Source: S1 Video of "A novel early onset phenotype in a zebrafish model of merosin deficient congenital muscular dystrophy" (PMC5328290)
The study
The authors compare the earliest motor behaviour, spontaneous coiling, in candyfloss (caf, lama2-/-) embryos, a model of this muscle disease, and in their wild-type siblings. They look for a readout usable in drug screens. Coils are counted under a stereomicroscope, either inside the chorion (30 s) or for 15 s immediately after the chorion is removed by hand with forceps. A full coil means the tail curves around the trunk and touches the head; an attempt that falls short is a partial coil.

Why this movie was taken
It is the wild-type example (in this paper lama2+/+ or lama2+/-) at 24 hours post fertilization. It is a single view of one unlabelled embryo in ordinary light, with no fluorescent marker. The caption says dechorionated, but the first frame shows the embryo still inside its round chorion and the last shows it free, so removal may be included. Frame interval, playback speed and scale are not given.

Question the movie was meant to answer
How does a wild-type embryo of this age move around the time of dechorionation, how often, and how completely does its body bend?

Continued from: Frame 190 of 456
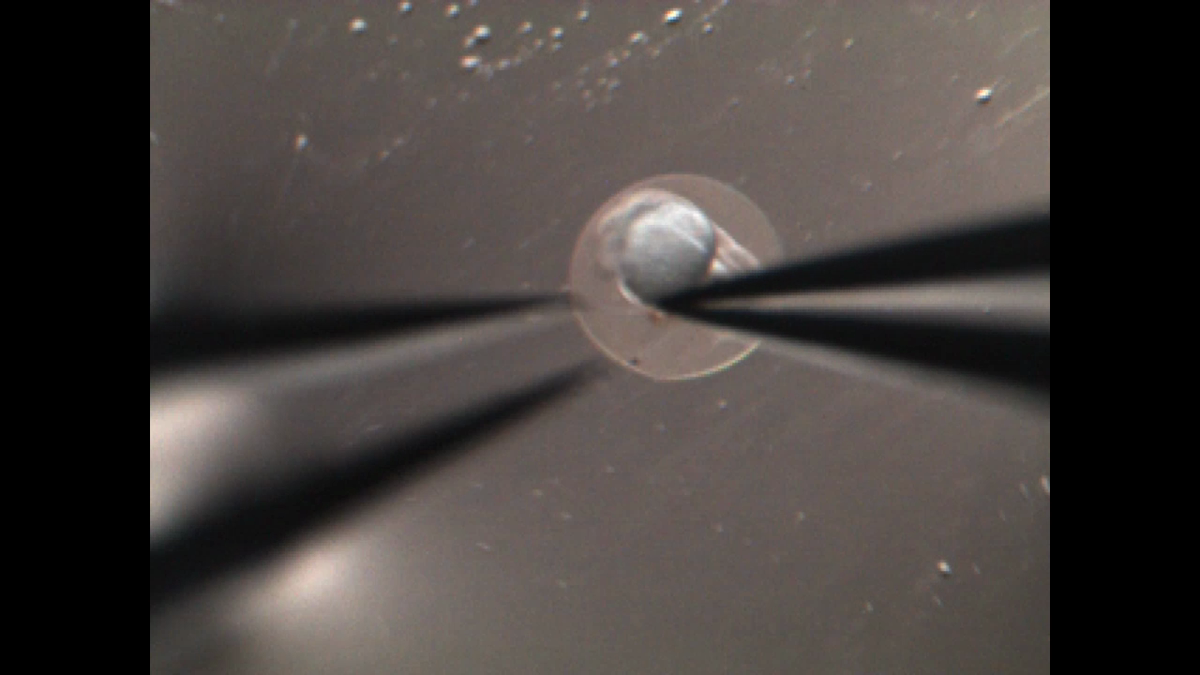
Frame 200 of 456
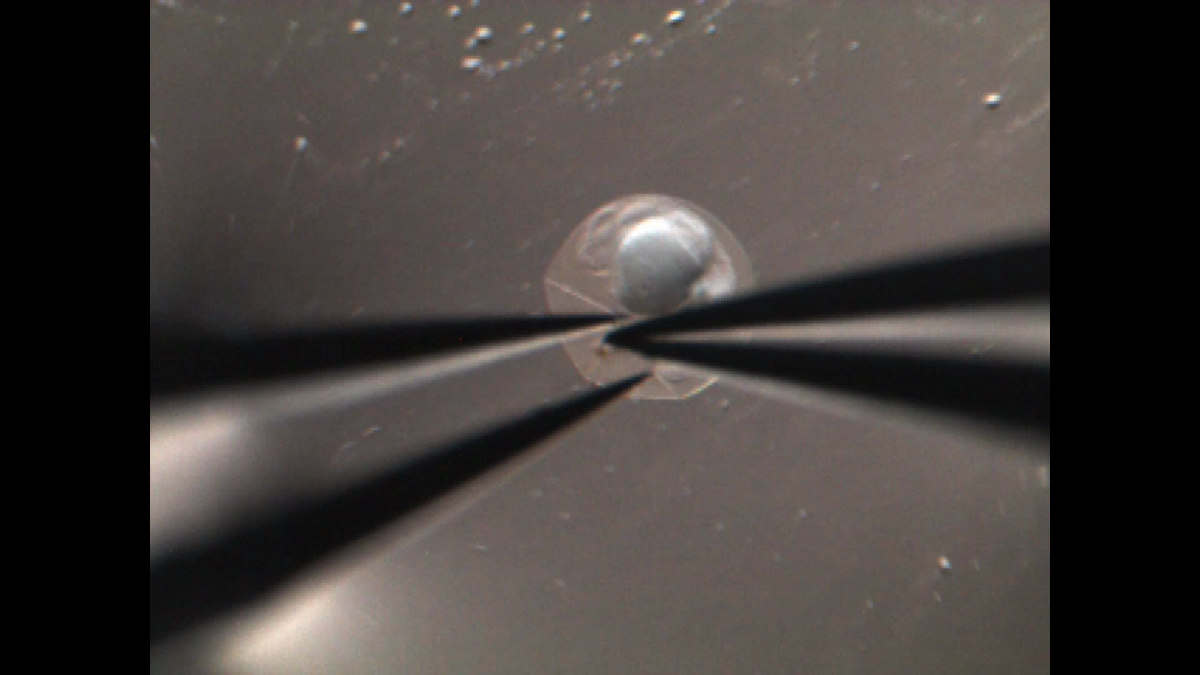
The embryo changes posture repeatedly inside its chorion, far more often than in its earlier quiet phase. Yolk and body first turn so that small parts of the body project from two sides of the yolk; they nearly hold that pose, turn again, and end with pale body tissue arching over the yolk. Repeated bursts of axial muscle, bending the trunk and rolling the yolk in the fluid, would explain this. The first turns come while the chorion is still round, so gross deformation of the wall did not cause them, although forceps contact or stirred fluid could still push the embryo or excite its sensory neurons.

Straight creases then spread from the prong tips and the rim becomes angular, so the forceps now load the chorion itself, supporting the earlier suspicion of a pinch. Its protein wall folds but shows no tear. Head and tail tip cannot be told apart reliably here, so no full coil can be scored.

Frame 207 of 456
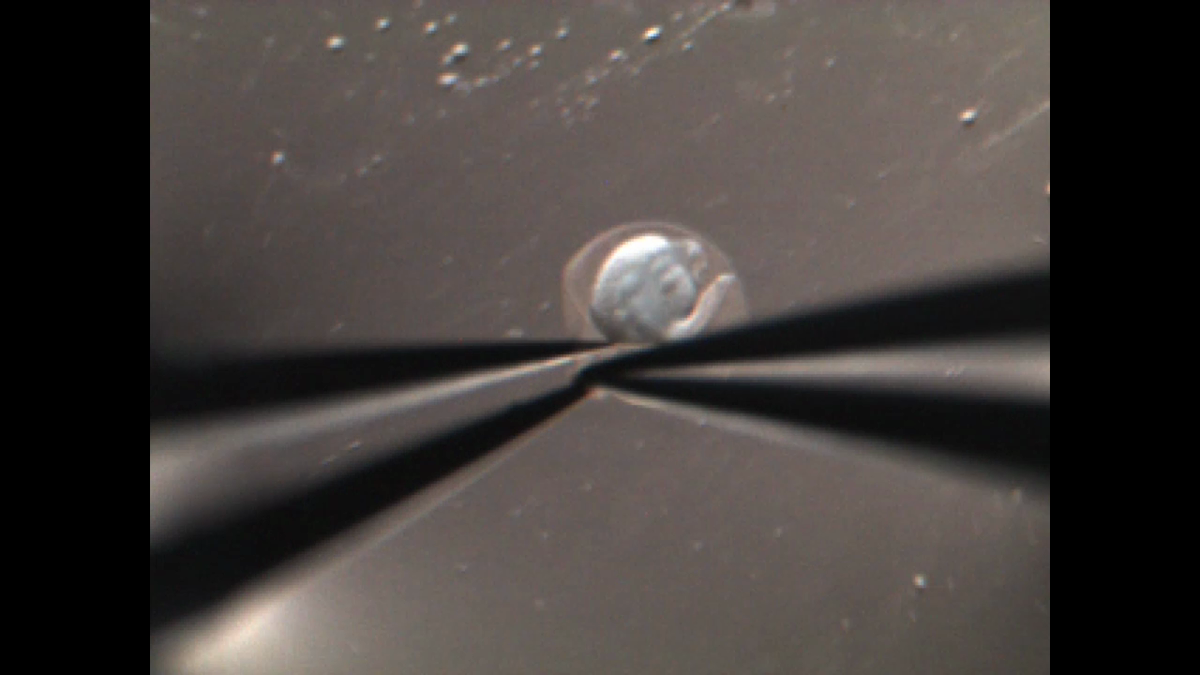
The embryo rolls and swings its tail into view while the forceps gather up part of its chorion. The body tissue arching over the yolk first shifts, then within about one frame step a pale strip, probably the tail, stands out from the yolk beside a prong. It narrows to a smooth curve, its free end toward the chorion wall, and then nearly holds. Rounded relief appears over the yolk, including a ring that may be an eye, so the head is probably turning toward the viewer.

A burst of axial muscle followed by sustained bending or slow relaxation could explain this. The lower prongs close at the same time, though, drawing in the creased wall and shrinking the embryo's space, so passive rolling is at least as likely. The tail now lies close to the probable head, but a gap remains and no full coil is seen.

The rim around the embryo looks unbroken; a tear could be hidden under the prongs.

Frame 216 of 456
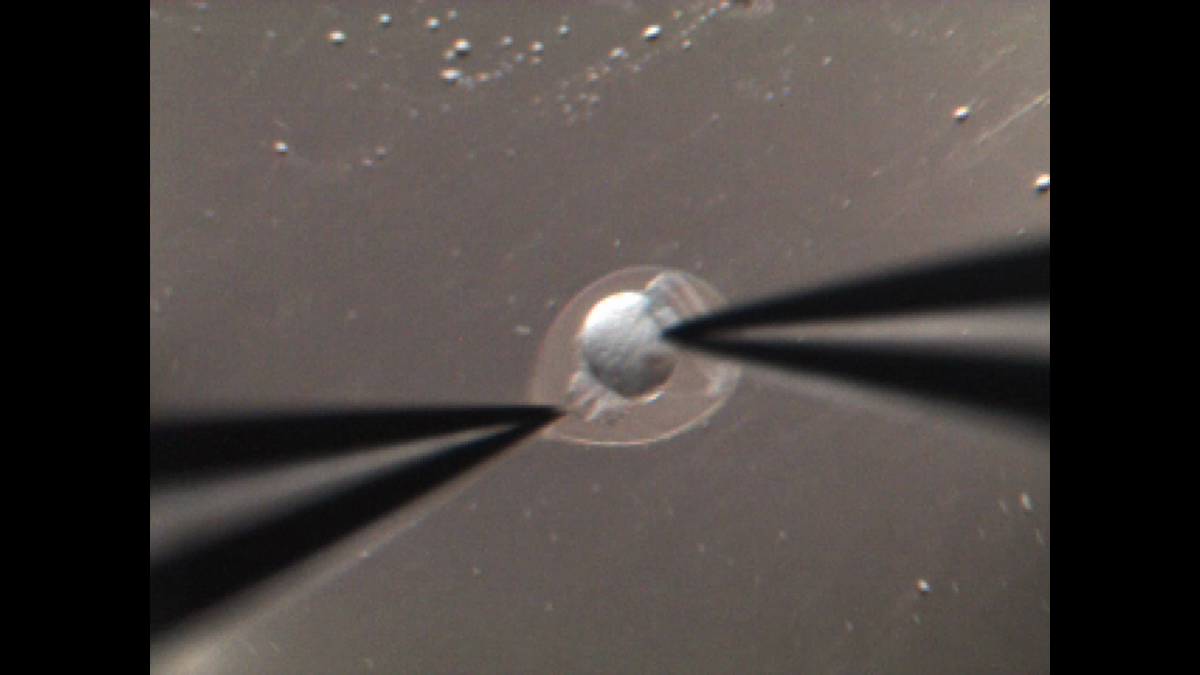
The embryo turns again inside its chorion, and the envelope recovers its roundness as the forceps ease. The tail strip slips out of view and the yolk turns smoother while the prongs have moved little. That timing suits axial muscle relaxing or a fresh burst rolling the body, although small shifts of the pinched wall could also have turned it. The chorion begins to fill out while the two sets of tips still meet, and rounds further as one tip draws away across the yolk. Pale body tissue then appears along the yolk's far flank, with more pale material near the rim.

The recovery shows that the protein wall had folded elastically. The stretch of rim uncovered now looks continuous, which weakens the earlier possibility of a hidden tear. The outline still tapers toward the tips that stayed behind, so that grip on the wall persists. Whether the moving tip has let go or still holds a fold is unclear, and some pale streaks may be folds rather than tail. The tail tip and head cannot be traced, so no full coil can be scored.

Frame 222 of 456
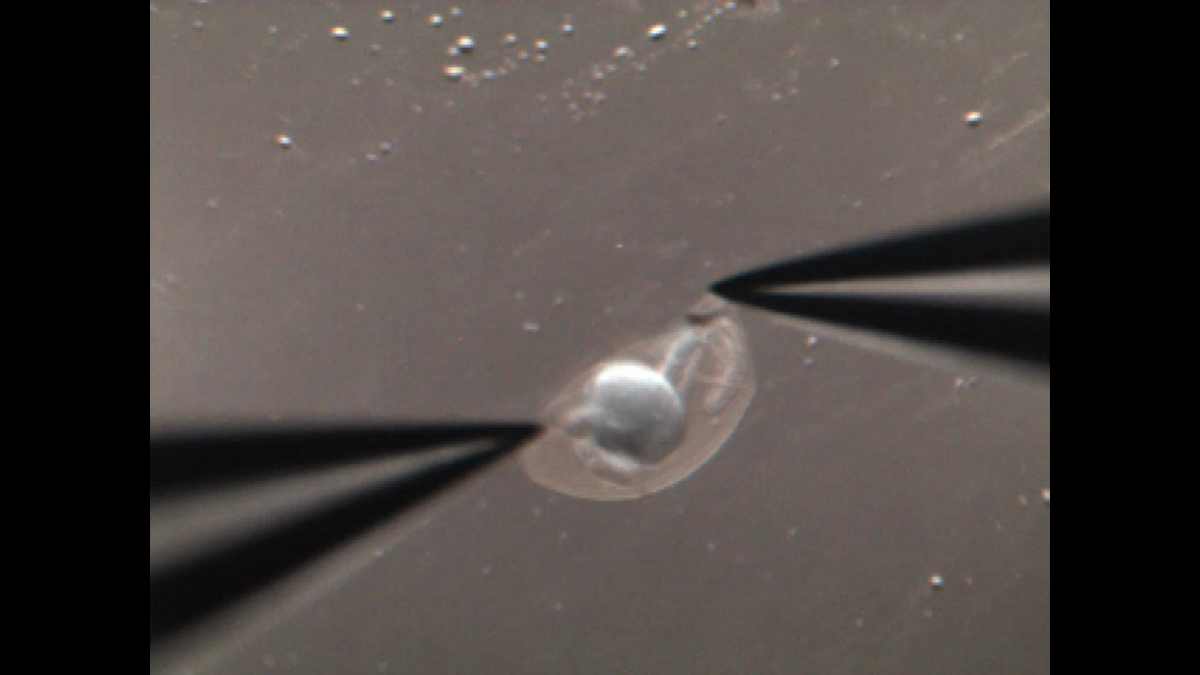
The chorion is now carrying tension between the two forceps. As one pair draws away from the other, the round envelope stretches into a pointed oval, its edge pulled nearly straight between the two tips and its free side still bulging. The protein wall gives a long way before failing, which fits a coat not yet weakened by hatching enzymes. A small dark nub beside the moving tip could be bunched wall or the start of a tear, but no opening is clear and the embryo has not come out.

The yolk turns smoother and shifts away from the line of pull, while the small projections beside it change shape, so the embryo rolls. Passive rolling is the simpler cause because it coincides with the pull, though a muscle burst could add to it. The arched strip I called body tissue straightens toward the moving tip, so it may be partly a chorion fold rather than trunk or tail. No coil can be scored.

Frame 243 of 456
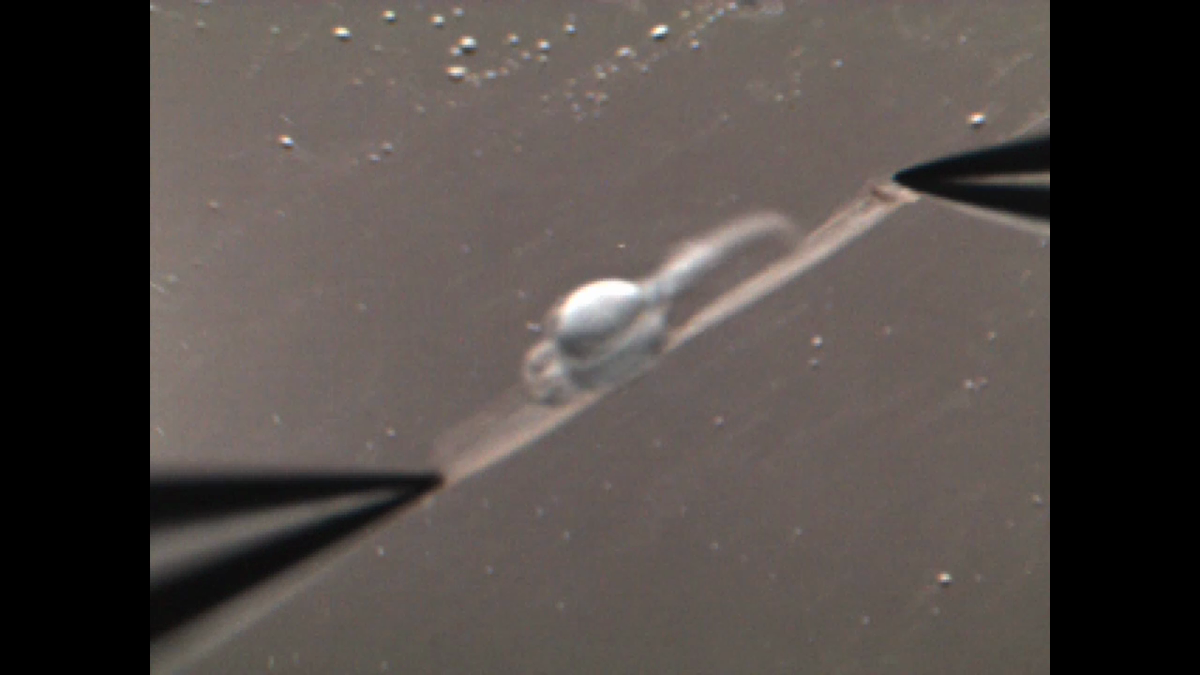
The embryo is squeezed out as its chorion gives way under the pull. As the forceps draw apart, the envelope first narrows into a tight spindle and compresses the embryo: the yolk lengthens along the line of pull, and the tail is bent into a kink in the narrow neck beyond it. The yolk then bulges past one long side of the wall, with an edge running across it between a rounded free part and a part still held in. The free part grows over about six frames, which places the opening along that side rather than at a forceps tip. The wall meanwhile thins to a flat strap, and the embryo lies beside it with its tail extended into open water. Head and lower body still overlap the strap, so release may not be complete.

The yolk's return toward a round shape suggests that its cell and covering tissue deformed without bursting. The tail's blurred, curved end shows fast movement. Elastic recoil of notochord and muscle could cause this, as could a touch-evoked contraction; no full coil is seen.

The dark nub stays at the forceps tip throughout, so it was probably bunched wall rather than a tear.

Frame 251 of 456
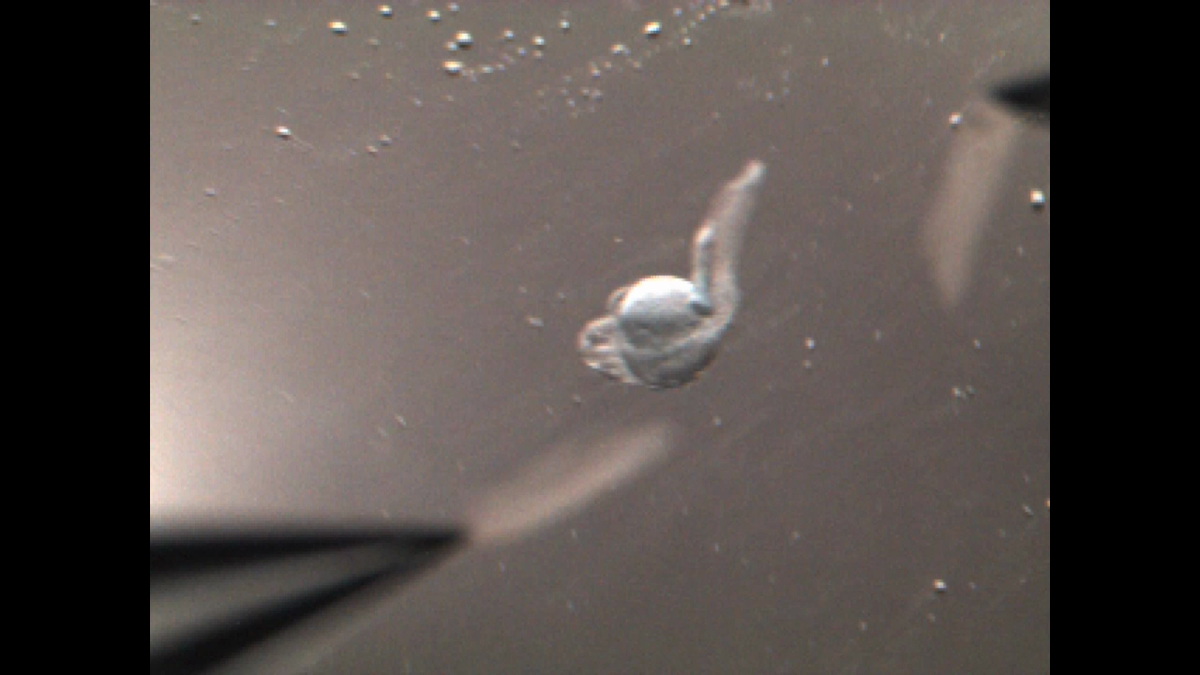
The embryo is now fully free, and its body settles into its own shape instead of the one the chorion imposed. The tail, hooked at its end as it came out, swings up away from the stretched wall and straightens quickly, then changes only slowly. Recoil of the stiff notochord and relaxing muscle would explain this fast-then-slow course, though a brief contraction could have started it. The trunk still curves around the yolk with the head on its far side, as expected before the body axis has fully straightened.

The strap of chorion snaps only after the tail has swung clear, and its halves stay on separate forceps. The embryo had therefore largely slipped out through an opening before that final break. The round yolk, and the narrow strip along the tail base that is probably its extension, look intact.

No full coil appears: the tail points away from the head. Despite strong handling, a clear touch-evoked response is not yet visible.

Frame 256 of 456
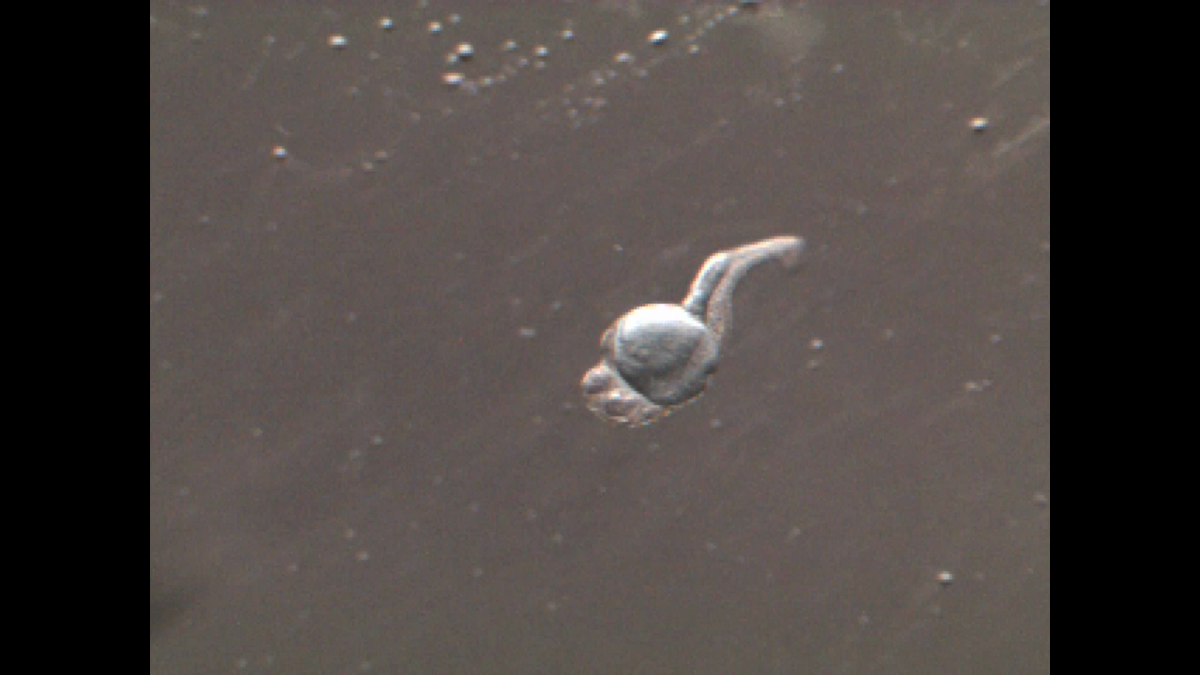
The freed embryo starts what is probably its first active bend in open water. Its tail stays nearly straight while the forceps lift away, then the end blurs as it tips over, and by the next frame the rear tail is sharply bent near the end of the yolk extension. The yolk and nearby particles shift much less, so a burst of axial muscle explains this better than water flow or optical bending at the surface. The quick onset after a pause also differs from the earlier slow settling.

The tail swings toward the back side in this view, away from the yolk and head. Because early coils normally bend sideways, this is probably a side bend seen obliquely, with some body roll; the head's rounded lobes are also clearer now.

Spontaneous spinal firing and a response to handling or the departing forceps both remain possible. So far it is at most a partial coil, and may be only the beginning of a larger one.

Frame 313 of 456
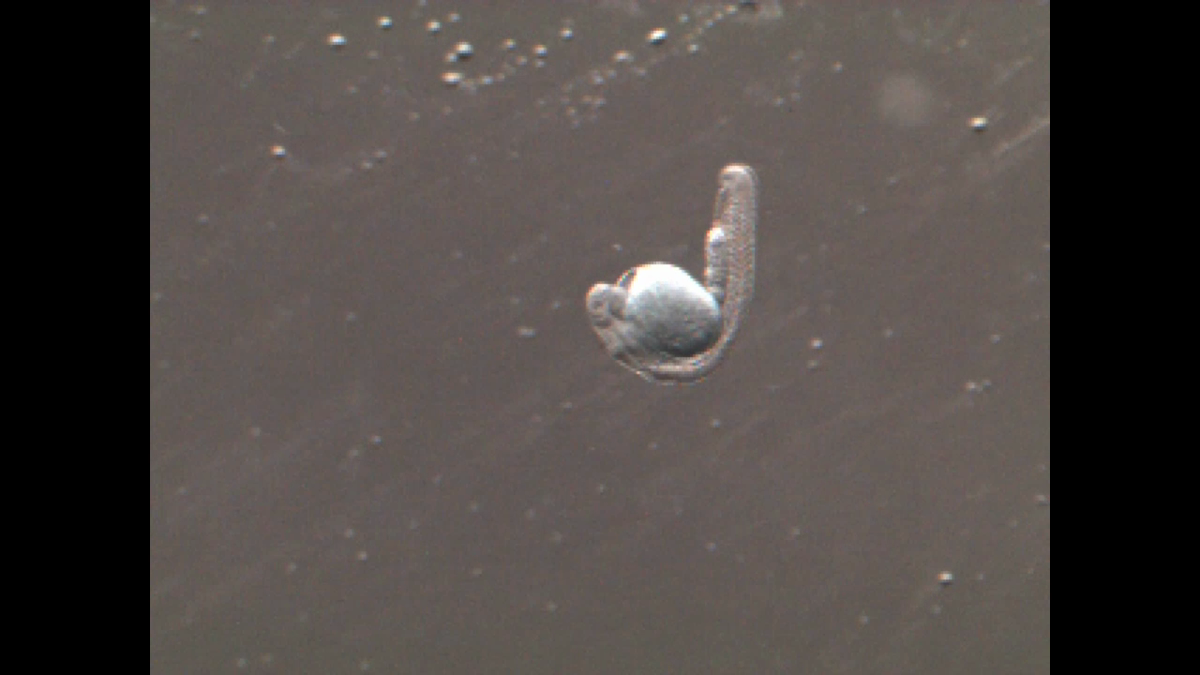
The freed embryo now makes its largest bends so far and then slowly relaxes. The bend that had just begun is held for several frames, then reverses: the tail straightens while the head and yolk roll. The rear body next shortens and kinks in view, so it is bending toward or away from the viewer. It then sweeps across and folds back beside the trunk, its blurred end reaching roughly the level of the head before curling against the rear trunk. These successive bends fit repeated bursts from the spinal circuit, perhaps alternating sides, but the rolling body hides which side contracts.

A fold this sharp suggests that axial muscle shortens strongly and passes its force along the body, as expected with intact attachment. Open water probably allows a reach that the chorion prevented. The tail lies beside the trunk without visibly touching the head, so this is a large partial coil at least; brief contact could have been missed.

The tail then swings back out and slowly lengthens in view as the remaining bend or tilt eases, consistent with relaxing muscle and notochord recoil. The forceps are gone, but handling could still have triggered these bursts.

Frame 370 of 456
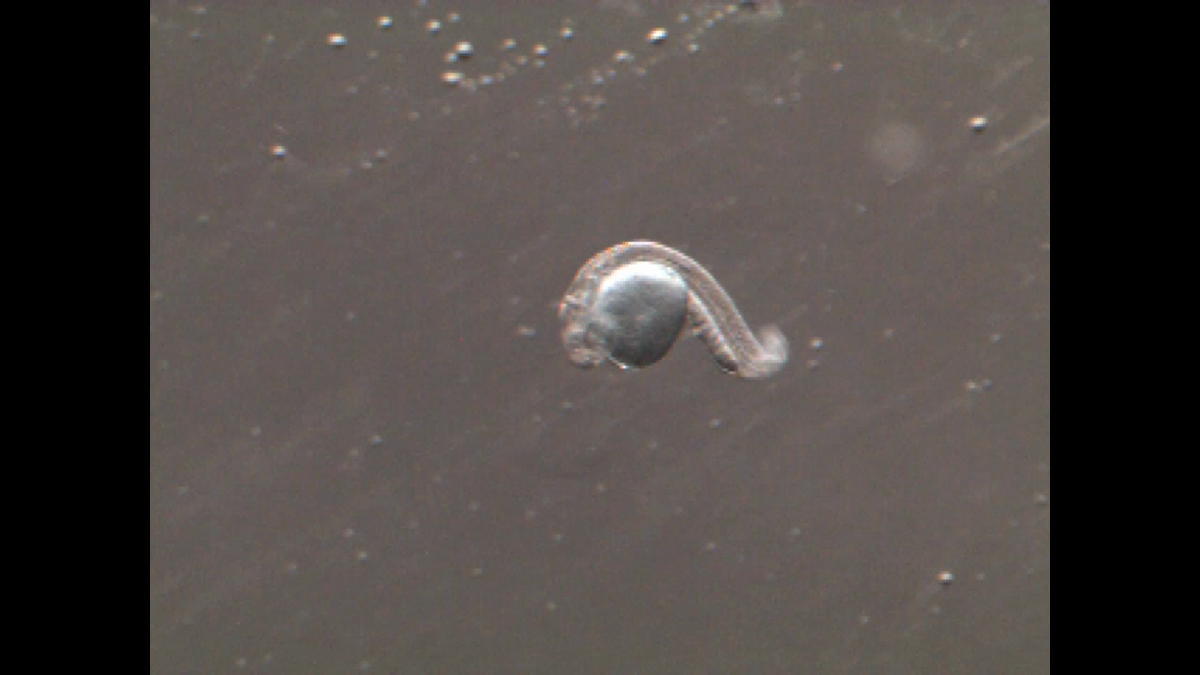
The freed embryo fires another strong bout of axial movement after a quiet spell. The trunk and tail first keep easing outward slowly, with only the tail end hooking slightly, as expected of relaxing muscle and notochord recoil. Then the tail shortens abruptly in view as the rear body bends toward or away from the viewer, its tip coming near the head with a gap still visible. The body next folds near the yolk extension, and the tail swings out again.

By the end the order from head to tail runs around the yolk in the opposite direction, so the embryo has rolled to show its other flank. Forceful sideways bending, with water resisting the tail, probably drove this roll. The tail end is blurred and bent, so movement continues.

No forceps are near, and the bout follows a pause, which favours spontaneous spinal firing, though lingering arousal from handling remains possible. This is a large partial coil at least; foreshortening could hide head contact.

